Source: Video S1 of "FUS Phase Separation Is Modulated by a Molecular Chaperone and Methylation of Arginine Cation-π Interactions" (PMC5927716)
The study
The authors purify full-length human FUS from insect Sf9 cells and test how salt, arginine methylation, changes to its sequence and binding partners affect its condensation in vitro, in cultured cells and in neurons.

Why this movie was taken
It is part of the basic description of condensates of normally methylated FUS (asymmetrically dimethylated, "ADMA FUS"; no methylation inhibitor). There are no cells: this is purified protein in buffer. Condensates were generally made with about 1 µM EmGFP-tagged FUS in low salt (50 mM NaCl); the exact mix for this movie is not stated. The imaging is structured illumination microscopy. The signal is presumably EmGFP-FUS; the blue-to-green colours look like an intensity scale, but this is not stated. The movie opens with a flat view carrying a clock in seconds and a 3 µm scale bar, and ends with a 3D rendering in a red box with numbered axes (units not given). Playback speed is not stated.

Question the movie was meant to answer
How do individual FUS condensates behave when they come into contact, and what does this say about their physical state?

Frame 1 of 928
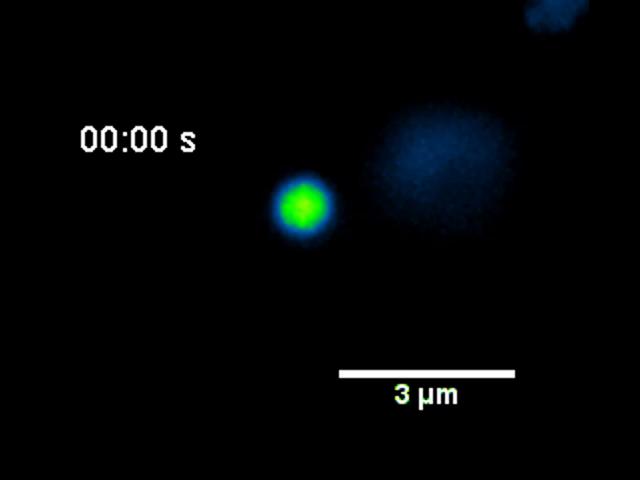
Purified FUS has separated from buffer into protein-rich condensates, with no cells, RNA or chaperones known to be involved. FUS carries a disordered, tyrosine-rich N-terminal domain and arginine-rich C-terminal regions. Other work indicates that cation-π contacts between those arginines and tyrosines, along with other weak contacts, hold many molecules together while letting them swap partners. Asymmetric dimethylation of the arginines weakens these contacts, so normally methylated FUS would be expected to condense less readily and stay more mobile than the hypomethylated form.

Here one condensate about 1 µm across is compact and circular in outline, with a strong, presumably EmGFP-FUS signal against nearly empty surroundings, so the protein is heavily concentrated inside. The round outline fits surface tension minimising the interface, but a gel that set after rounding up would look the same. A broader, faint body about 2.4 µm wide lies beside it, and part of another sits farther off; both are probably condensates mostly outside the focal plane, so their dimness need not mean less protein.

Nothing is touching in this plane yet. Contact is the test: liquid droplets should merge and relax into one sphere, whereas gelled ones should stick and keep their separate shapes.

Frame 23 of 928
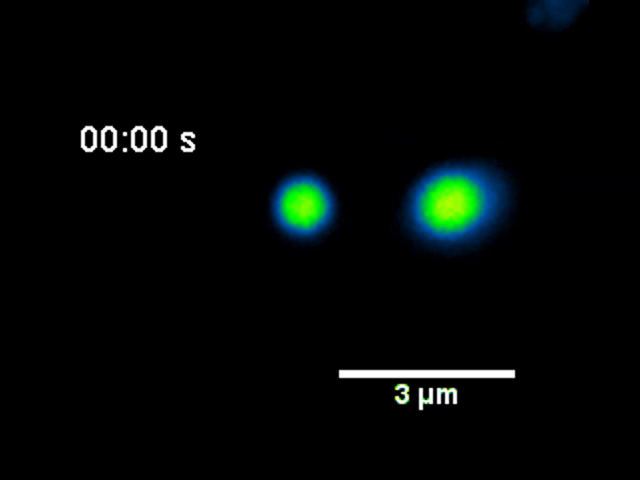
The mobile FUS condensate is probably wandering by Brownian motion, as thermal collisions from the buffer push a micrometre-sized body around. The faint neighbour has come into the focal plane as a compact, strong-signal body. It brightened, faded and spread, then brightened again, while its centre moved back and forth and ended about 0.8 µm from where it began. That reversal fits movement up and down through focus better than dispersed FUS condensing in place, so the earlier 2.4 µm width was mostly defocus blur; its bright core is about 1.2 µm across.

The first condensate keeps its place, size and signal, so it is probably resting on or stuck to the glass. About 1 µm of buffer still separates the two in this plane, and nothing has fused. The mobile one's lopsided outline may come from motion during imaging, so it is not evidence that the condensate is deforming. The clock still reads zero, so all this took less than a second, a quick pace that suits thermal motion of so small a body.

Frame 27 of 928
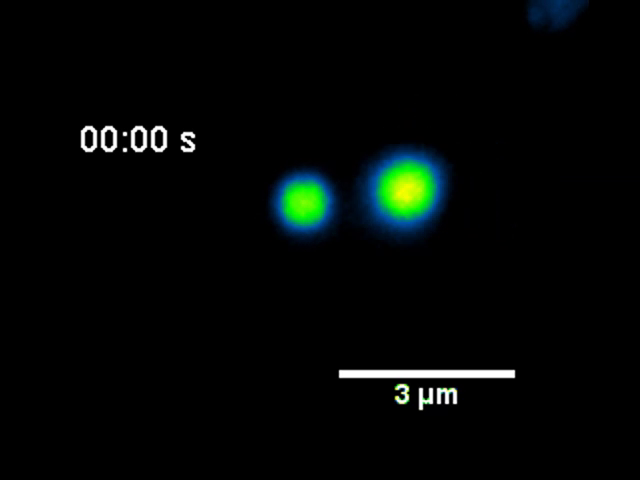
The mobile FUS condensate has wandered toward its stationary neighbour, closing the centre-to-centre distance from about 2.5 to 1.8 µm and leaving roughly half a micrometre of buffer in this plane. Chance diffusion is the simplest cause. If the buffer is near 50 mM NaCl, charge on the protein is screened within a couple of nanometres and FUS's sticky contacts reach no farther, so attraction across this gap is unlikely. A weak flow that leaves a surface-bound neighbour in place remains possible.

The mobile condensate's faint skirt swapped from its far side to its near side and then shrank, leaving a nearly circular body. That strengthens the view that its lopsidedness came from movement during acquisition. Its brighter core probably means it sits closer to focus, not that it gained protein. The very faint haze in the gap could be the same smear, so it is not evidence of a FUS bridge.

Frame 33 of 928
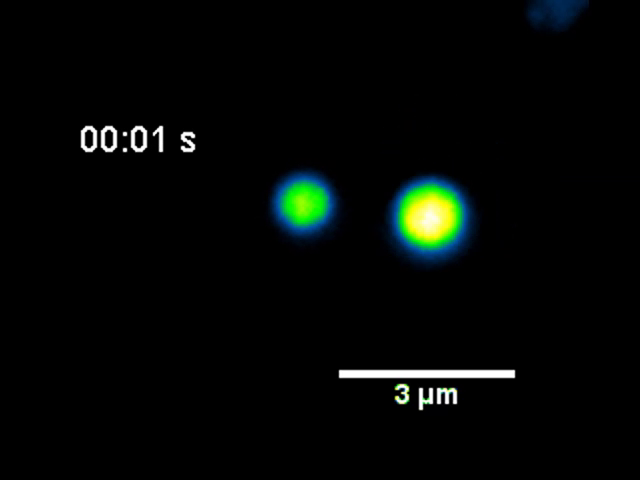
The mobile FUS condensate has reversed course and wandered off from its neighbour without having visibly touched it. It first slid past at a nearly constant separation, then jumped about 0.4 µm away, and the centres are now roughly 2.2 µm apart. The net shift of about 0.6 µm took only about 0.2 s, judging by the even ticking of the clock. That still fits Brownian motion, since a free 1.3 µm sphere in water-like buffer should typically diffuse about 0.5 µm in that time. The change of direction also weakens both attraction and a steady flow as explanations for the earlier approach.

Just before the jump its faint skirt pointed the way it then moved, and afterwards the outline was round, again suggesting motion blur. Its stronger signal at similar size probably reflects better focus and less smearing. The gap is now dark, so the earlier haze was not a lasting FUS bridge. The neighbour stays anchored, and liquid versus gel remains untested.

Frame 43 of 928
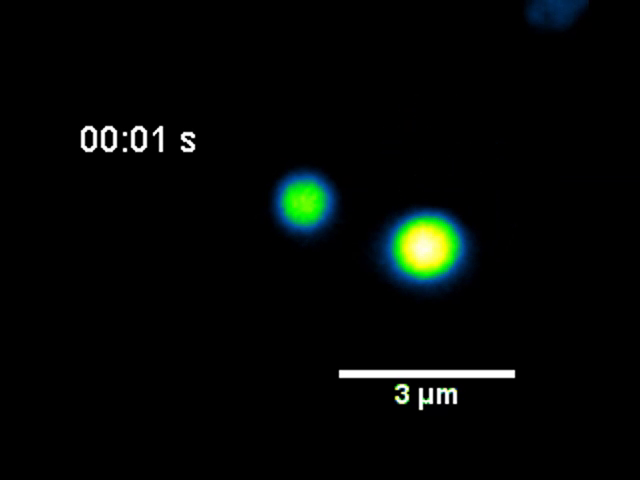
The mobile FUS condensate keeps wandering without meeting its neighbour. It travels about half a micrometre sideways past the anchored one, in small steps mostly in one direction, and the centres stay roughly 2.2 µm apart. Such a run can arise by chance in Brownian motion over so few steps, but it means a weak local flow is less firmly excluded than I suggested earlier, since stuck condensates would not reveal one. The steady spacing is probably coincidence: the gap stays dark, so no FUS bridge capable of tethering them is visible.

The mobile condensate stays strong in signal throughout, so it has remained near focus while moving sideways. Protein-dense condensates sink, so it may now be skimming close to the glass without sticking. It ends slightly widened, with a faint skirt toward its neighbour's side, matching its latest drift and more likely motion blur than deformation. Its physical state is still untested.

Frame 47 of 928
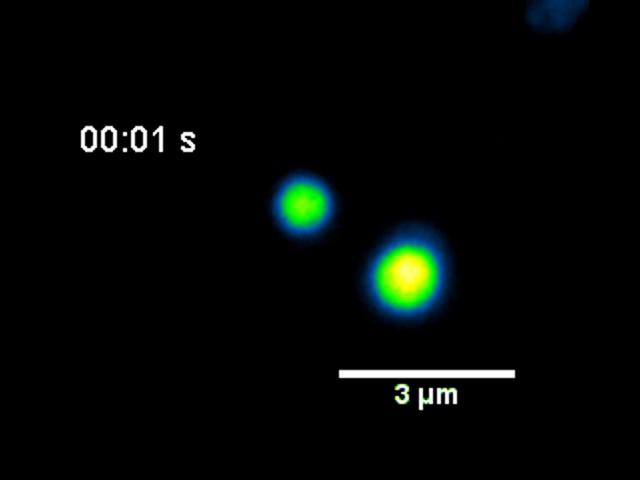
The mobile FUS condensate is still diffusing freely, covering about 0.6 µm while passing its neighbour without touching it. The centres remain roughly 2.2 µm apart, but the earlier range of 1.8 to 2.5 µm argues against a fixed-length tether, and the gap still shows no FUS bridge. A run this size fits Brownian motion for a sphere of this size, though a weak local flow could add to it.

Its faint skirt first points the way it then travels, and afterwards lies on the side it came from. Switching this fast strengthens the motion-blur reading over a shape change or shed protein. Its peak signal falls as the skirt grows, so the same FUS is probably being smeared over a larger area, perhaps with a slight focus change, rather than lost.

The anchored condensate shifts by only about 0.05 µm, which could be stage drift or slight play in its attachment. Without contact, liquid versus gel remains untested.

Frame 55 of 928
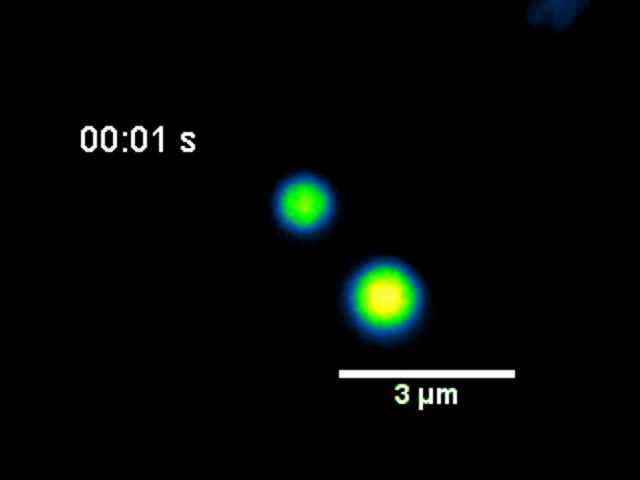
The mobile FUS condensate is still diffusing without meeting its neighbour, and this run is uneven: it barely moves at first, jumps roughly half a micrometre in a single step, then edges on by about 0.1 µm. A pause followed by a jump fits thermal motion better than a steady flow, although an intermittent flow or a brief sticking to the glass could also produce it. The spacing creeps up to about 2.25 µm and falls back to 2.1 µm, with the gap still dark, so again nothing suggests a FUS tether.

Right after the jump the condensate is drawn out with a faint skirt toward where it came from, then turns round again. That is probably motion blur rather than elastic recoil or liquid relaxation. Its peak signal falls and then partly recovers while the anchored condensate stays steady, which favours smearing or a focus change over loss of FUS or a change in illumination. Without contact, liquid versus gel is still open.

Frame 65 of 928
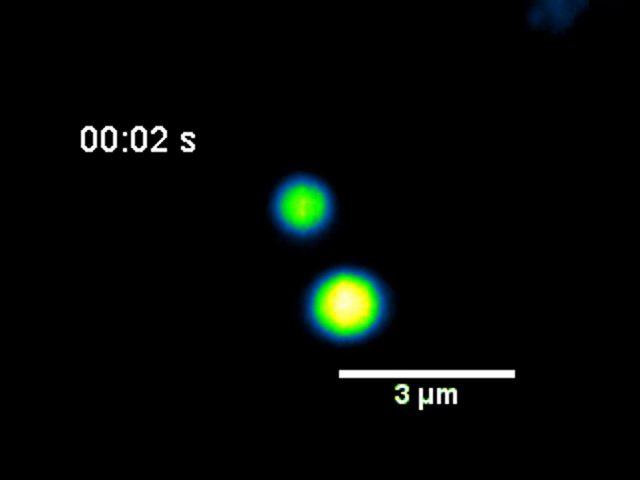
The mobile FUS condensate diffuses back toward its anchored neighbour, repeating its earlier near approach. It first drifts slightly away, to about 2.3 µm between centres, then turns and closes to roughly 1.85 µm over several uneven steps, leaving about half a micrometre of buffer in this plane. The turn fits thermal motion better than a constant flow, although a fluctuating flow remains possible. The gap is still too wide for FUS's short-range contacts to pull across, and it stays dark, so this approach is probably chance.

The faint skirt points along the path ahead, then lies behind, and finally the condensate is slightly wider, by less than 10%, along its latest direction of travel. Motion blur explains this best; attraction to the neighbour would be expected to stretch it toward that neighbour instead. Its rising signal without growth, beside a nearly unchanged neighbour, probably means better focus rather than FUS recruitment. Without contact, fusion remains untested.

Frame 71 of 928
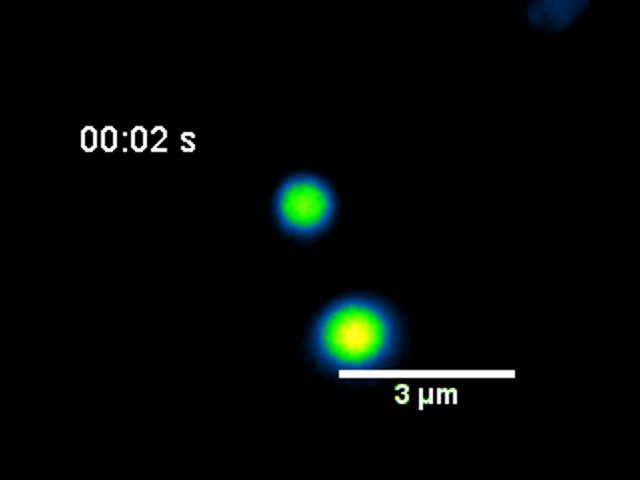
The mobile FUS condensate has backed away again without touching its neighbour, so this second near approach also ended without capture. The centres separate from about 1.85 to 2.4 µm, and the buffer gap widens to about 1 µm. Retreating twice from a gap of roughly half a micrometre suggests that any attraction at that range is too weak to overcome thermal motion. This says nothing about how well the surfaces would stick once they met.

The retreat is uneven: the condensate barely moves, jumps about 0.3 µm away, then adds about 0.2 µm on a more sideways course. Brownian motion fits best, though a fluctuating flow remains possible. Its faint skirt lies ahead of the jump, then behind it, and finally becomes more even around the body. Smearing, perhaps with slight defocus at the end, explains this and the dip and partial recovery in signal better than shed FUS. Fusion remains untested.

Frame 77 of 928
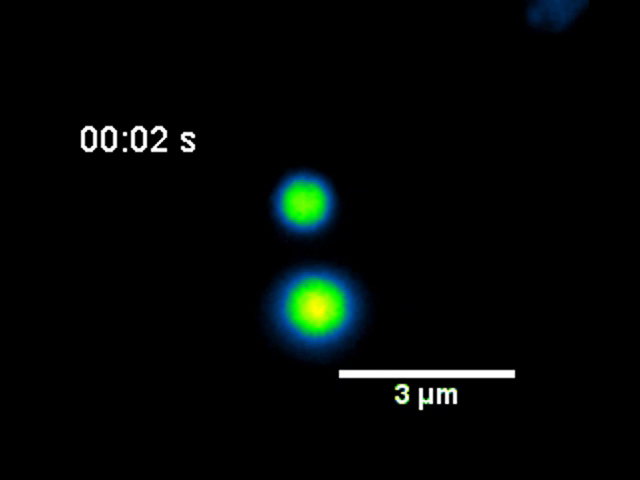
The mobile FUS condensate has diffused back toward its anchored neighbour for a third time, again stopping short of contact. In about 0.2 s it covers about 0.8 µm, barely moving at first, then jumping nearly 0.6 µm and adding about 0.2 µm. The centres close from about 2.4 to 1.8 µm, leaving roughly half a micrometre of buffer. Repeated returns do not require attraction: if the dense condensate has sunk near the glass, it searches almost a two-dimensional layer, where a random walk often revisits the same place. The jump also ran roughly 45° off the line to the neighbour, so it gives no sign of a direct pull. A run this long in so short a time is on the large side for diffusion alone, and a brief flow may have helped.

Its faint skirt lies ahead of the jump, then behind it, while the signal dips and recovers, so smearing again fits better than deformation. The final, more even halo around a bright core may reflect slight defocus or small random movements, rather than FUS spreading toward the neighbour. The gap remains dark, and fusion is still untested.

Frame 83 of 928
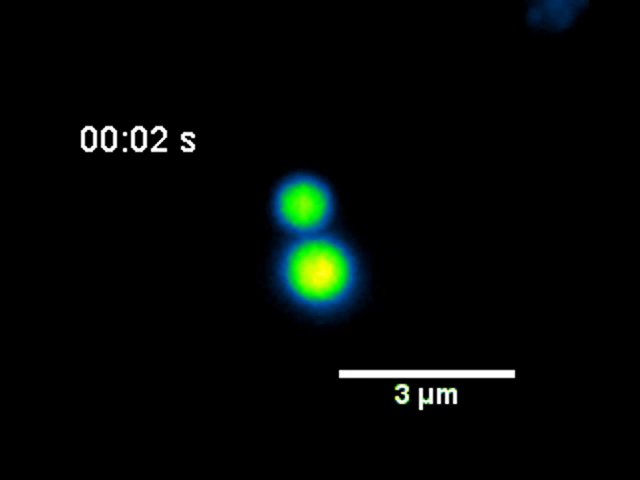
The mobile FUS condensate has reached its anchored neighbour, the first apparent contact in the movie. Chance diffusion is enough to explain the arrival: it crept about 0.2 µm closer, then jumped nearly half a micrometre, bringing the centres from about 1.8 to 1.2 µm apart. That is close to the sum of their radii, and a weak signal now fills the formerly dark gap.

Fusion has not visibly begun. Both bodies keep nearly circular outlines and separate bright cores, with no FUS-dense neck between them. The weak signal may be overlapping blur, so a thin buffer film, or a height difference between the two, could still separate the surfaces. Liquid droplets also pause like this, because that film must drain before FUS molecules can bind across the interface, so the round shapes do not yet favour a gel.

The mobile condensate's dip and recovery in signal again fits smearing or a focus change. What matters now is whether a neck forms and widens, the pair stays stuck, or they part.

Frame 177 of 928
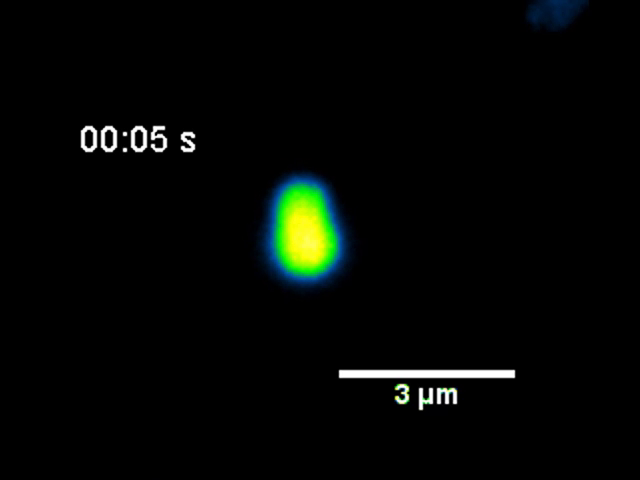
The two FUS condensates are fusing like viscous liquid droplets, but not from the first meeting. The mobile one first drifts away again, to nearly 1.5 µm between centres, and keeps wandering sideways for most of a second, so the contact I suspected earlier was probably not bonded. At about 3.5 s it closes abruptly to about 1.0 µm and a FUS-dense neck appears. Within roughly another 0.2 s the neck widens from about 0.5 to 0.8 µm, and by about 4.5 s the waist has almost gone. The body then lingers near 1.7 µm long, and by the end, with the clock reading 5 s, it is egg-shaped and still about 1.5 times longer than wide. Slight tilting or attachment to the glass could explain the pause.

Once the surfaces meet, FUS molecules can probably bind across the interface and keep swapping partners, letting surface tension pull protein into the curved neck. Stuck rigid spheres would keep their waist, even with one partly above the other, so a set gel now looks unlikely. Relaxation over seconds is far slower than for water droplets this small, implying a viscous, perhaps viscoelastic, interior.

Signal rises in the formerly dimmer half, consistent with mixing, but one label cannot separate mixing from thickening. Rounding is still incomplete.

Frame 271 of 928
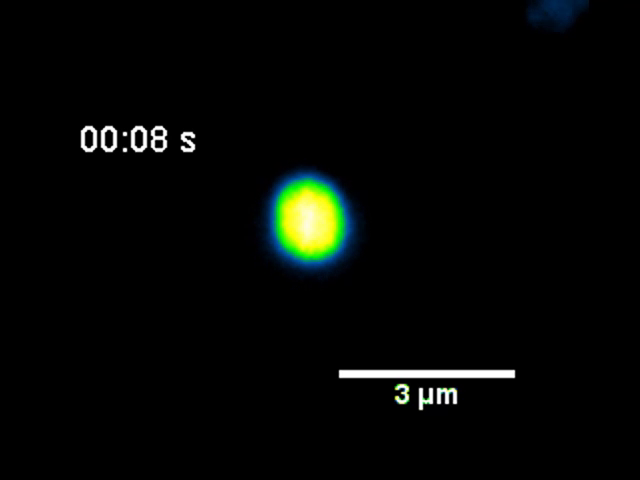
The fused FUS condensate is relaxing toward a sphere, the behaviour expected of a liquid in which molecules break and remake contacts fast enough to flow. Over about 3 s its length-to-width ratio falls from roughly 1.5 to just under 1.2. The tapered half fills out first, giving a smooth oval by about 7 s, and the oval then shortens and widens with no sign of arrest. Surface tension probably drives FUS from the strongly curved ends into the flatter sides. The projected area stays nearly constant, which fits redistribution rather than loss.

The end of the narrower half nearly holds its place while the broader end draws in by about 0.25 µm. The narrower half probably came from the smaller, anchored condensate, so attachment to the glass may fix that end and slow rounding.

The decay time, roughly 3 s for this micrometre-sized body, supports a viscous interior, though viscosity cannot be calculated without the surface tension. The brighter core probably reflects greater thickness or better focus, and mixing remains unproven.

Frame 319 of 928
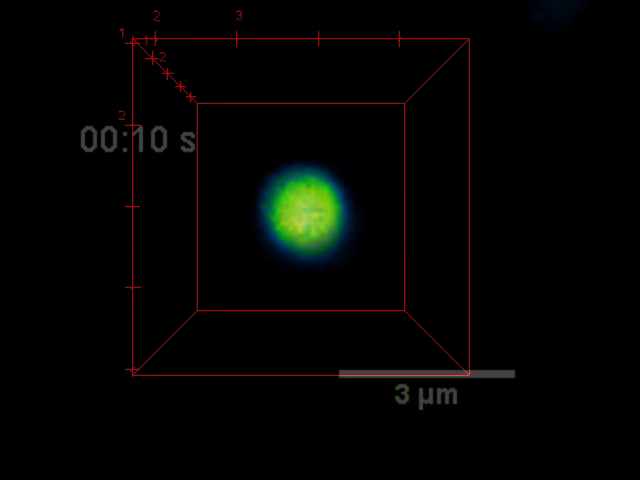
The fused FUS condensate is still relaxing and stays a single, smooth body, with no waist reappearing. From about 9 to 10 s its length-to-width ratio eases from just under 1.2 to about 1.1. The change looks small because little elongation is left, but the remaining excess shrinks at about the same relative rate as before. That is what a viscous drop should do, because the curvature differences that let surface tension drive flow fade as it rounds. There is no sign yet of the arrest expected if elasticity in the FUS network or pinning to the glass had set a final shape, although one more second is too short to exclude a small lasting elongation. Size and signal hold nearly steady until 10 s, so FUS is not detectably being lost.

The final dimming, mottling and broader outline come from the cross-fade into a 3D rendering and say nothing about dissolving or hardening. The rendering may show whether the condensate is also rounded in depth, but its time point is not stated.

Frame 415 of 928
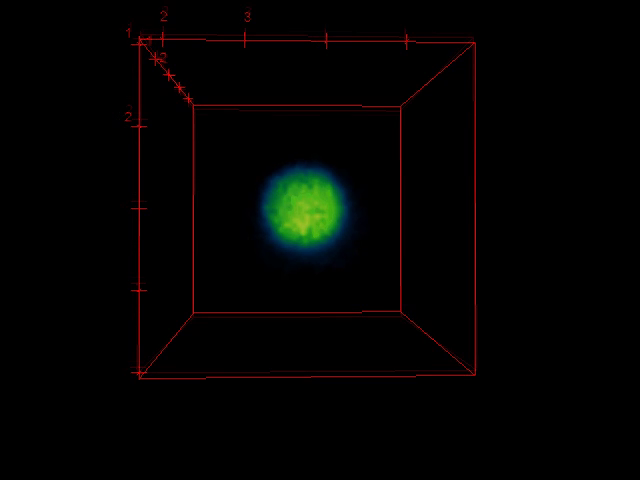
The FUS condensate is now shown as a still 3D volume, so nothing here reports further flow, hardening or loss of protein. Face-on, it is a single body with no waist or second FUS-dense core, and its outline is within about 5% of circular, rounder than the roughly 10% elongation left at 10 s. If this is the same condensate scanned later, surface tension probably finished most of the rounding, which would favour unfinished relaxation over lasting elasticity or pinning. The time and identity are not stated, though, and the rendering's intensity cut-off could change the outline. Its width, roughly 1.4 axis units after allowing for perspective, would fit the fused body if the units are micrometres.

The mottling keeps its pattern throughout, as expected of one fixed volume; it is probably reconstruction noise rather than FUS subdomains. The view has only begun to tilt, so a sphere cannot yet be told from a cap flattened on the glass.

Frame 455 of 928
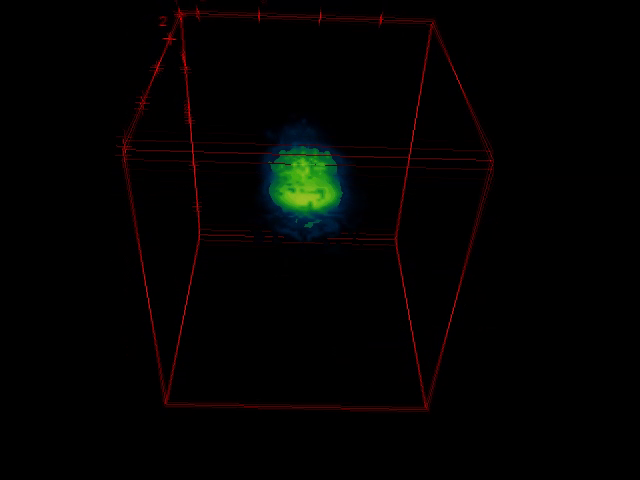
The FUS condensate is still a fixed volume, now tilted toward a side view, so its changing outline comes from the viewpoint and not from flow. The protein-dense body proves thick: its strong-signal part is about as tall as it is wide in this oblique view, which argues against a thin film spread over the glass. Surface tension probably keeps FUS in a compact drop despite any adhesion. Slight flattening can't be excluded, because poorer depth resolution stretches the apparent height and probably also makes the faint caps beyond both ends.

The body has a slight notch partway through its depth, with a broader, stronger-signal portion on one side. That could be a waist left where one condensate fused partly above the other, or FUS accumulating near a surface. More likely it is uneven depth sampling, the rendering cut-off or motion between slices, since the jagged edges emerge with tilt. It therefore doesn't overturn the liquid reading from the timed fusion, and a fuller side view should show whether either end is flat.

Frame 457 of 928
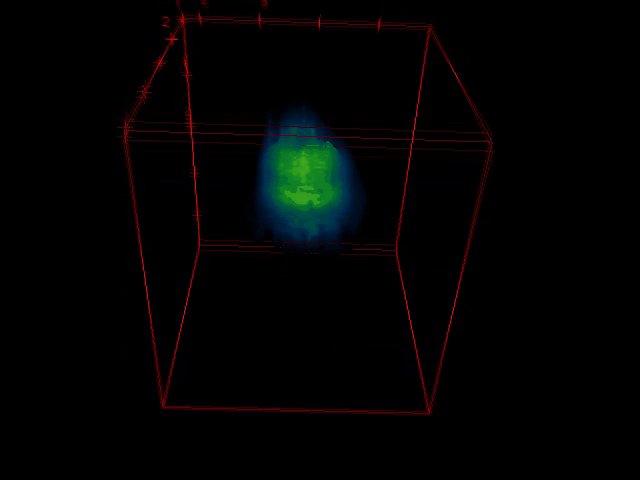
The FUS condensate itself has not visibly changed: this is still one fixed volume, and its new appearance arrives in a single step while the box keeps turning smoothly. Flow, swelling or release of FUS would not be timed to the viewing angle, so the rendering has probably switched the direction in which it slices and blends the data. The brightest internal patches stay in place while the strong signal dims and a faint envelope appears around it.

The notch largely disappears in this step, so my suggestion of a leftover fusion waist is weaker still; the protein-dense core now has nearly straight sides and remains about as tall as wide. The envelope is stretched along the depth axis and broader toward one end, which fits out-of-focus light better than a dilute FUS shell or a film wetting the glass. Because this blur hides both ends, neither a true sphere nor a flattened contact with the glass can be established, and the evidence for liquid behaviour still rests on the timed fusion.

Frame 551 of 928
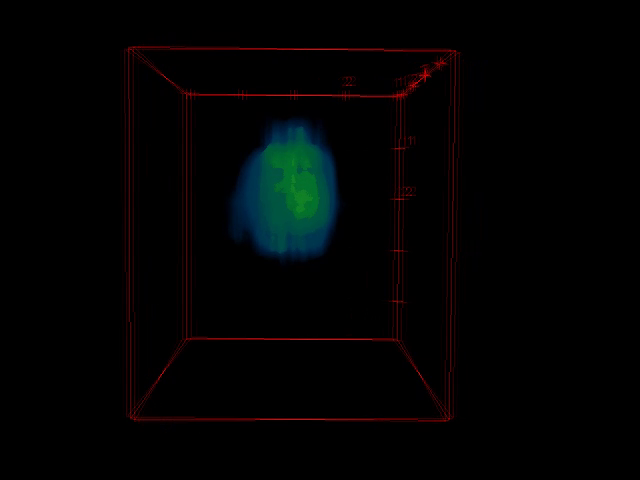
The FUS condensate is still one fixed volume, now turned side-on and swung roughly a quarter-turn about its depth axis, so none of these changes reports flow. Its strong-signal core keeps nearly the same width from each side, with no persistent waist or second lobe. One nearly round body is what surface tension should leave after complete fusion, and a leftover fusion waist now looks unlikely, provided this is the same condensate.

Seen squarely, the core is roughly 1.4–1.8 times taller than wide, depending on where its edge is drawn; the oblique view made it look equally tall and wide. The streaks and the stepped narrow cap also follow the depth axis, so poorer axial resolution and reconstruction probably explain more of this than a FUS column. The broader faint skirt does not: it passes from one flank to the other as the volume turns, so it lies on one side of the body. One end is blunt, which could be flattening on glass or an abrupt end to the depth signal. Internal bright patches rearrange with viewing angle, so they are not reliable evidence of FUS subdomains.

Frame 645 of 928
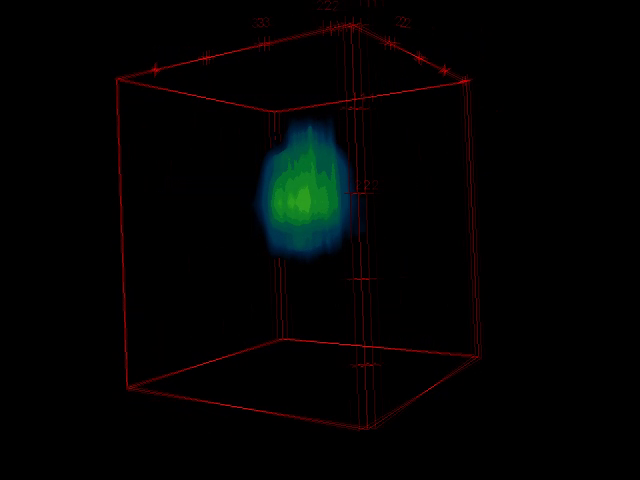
The FUS condensate is still one fixed volume, so this further turn of about 130° about its depth axis reports no flow. Its main body keeps nearly the same width all the way round, with no second lobe or waist. Since a waist hidden from one side should appear from another, this strengthens the case for complete fusion into one rounded body, if this is the condensate that was timed.

The strongest signal settles at one depth, near the middle, while its patches split and merge with angle. That fits the thickest or best-focused level of a single drop better than FUS subdomains.

The faint skirt stays on one visible side for much of this turn and then crosses back to the other, again as expected if it belongs to one flank. Axial blur alone therefore does not explain it. Drift between slices is probable, though a dim FUS fringe or small neighbour remains possible. The stepped cap persists, so the true depth profile is still unresolved.

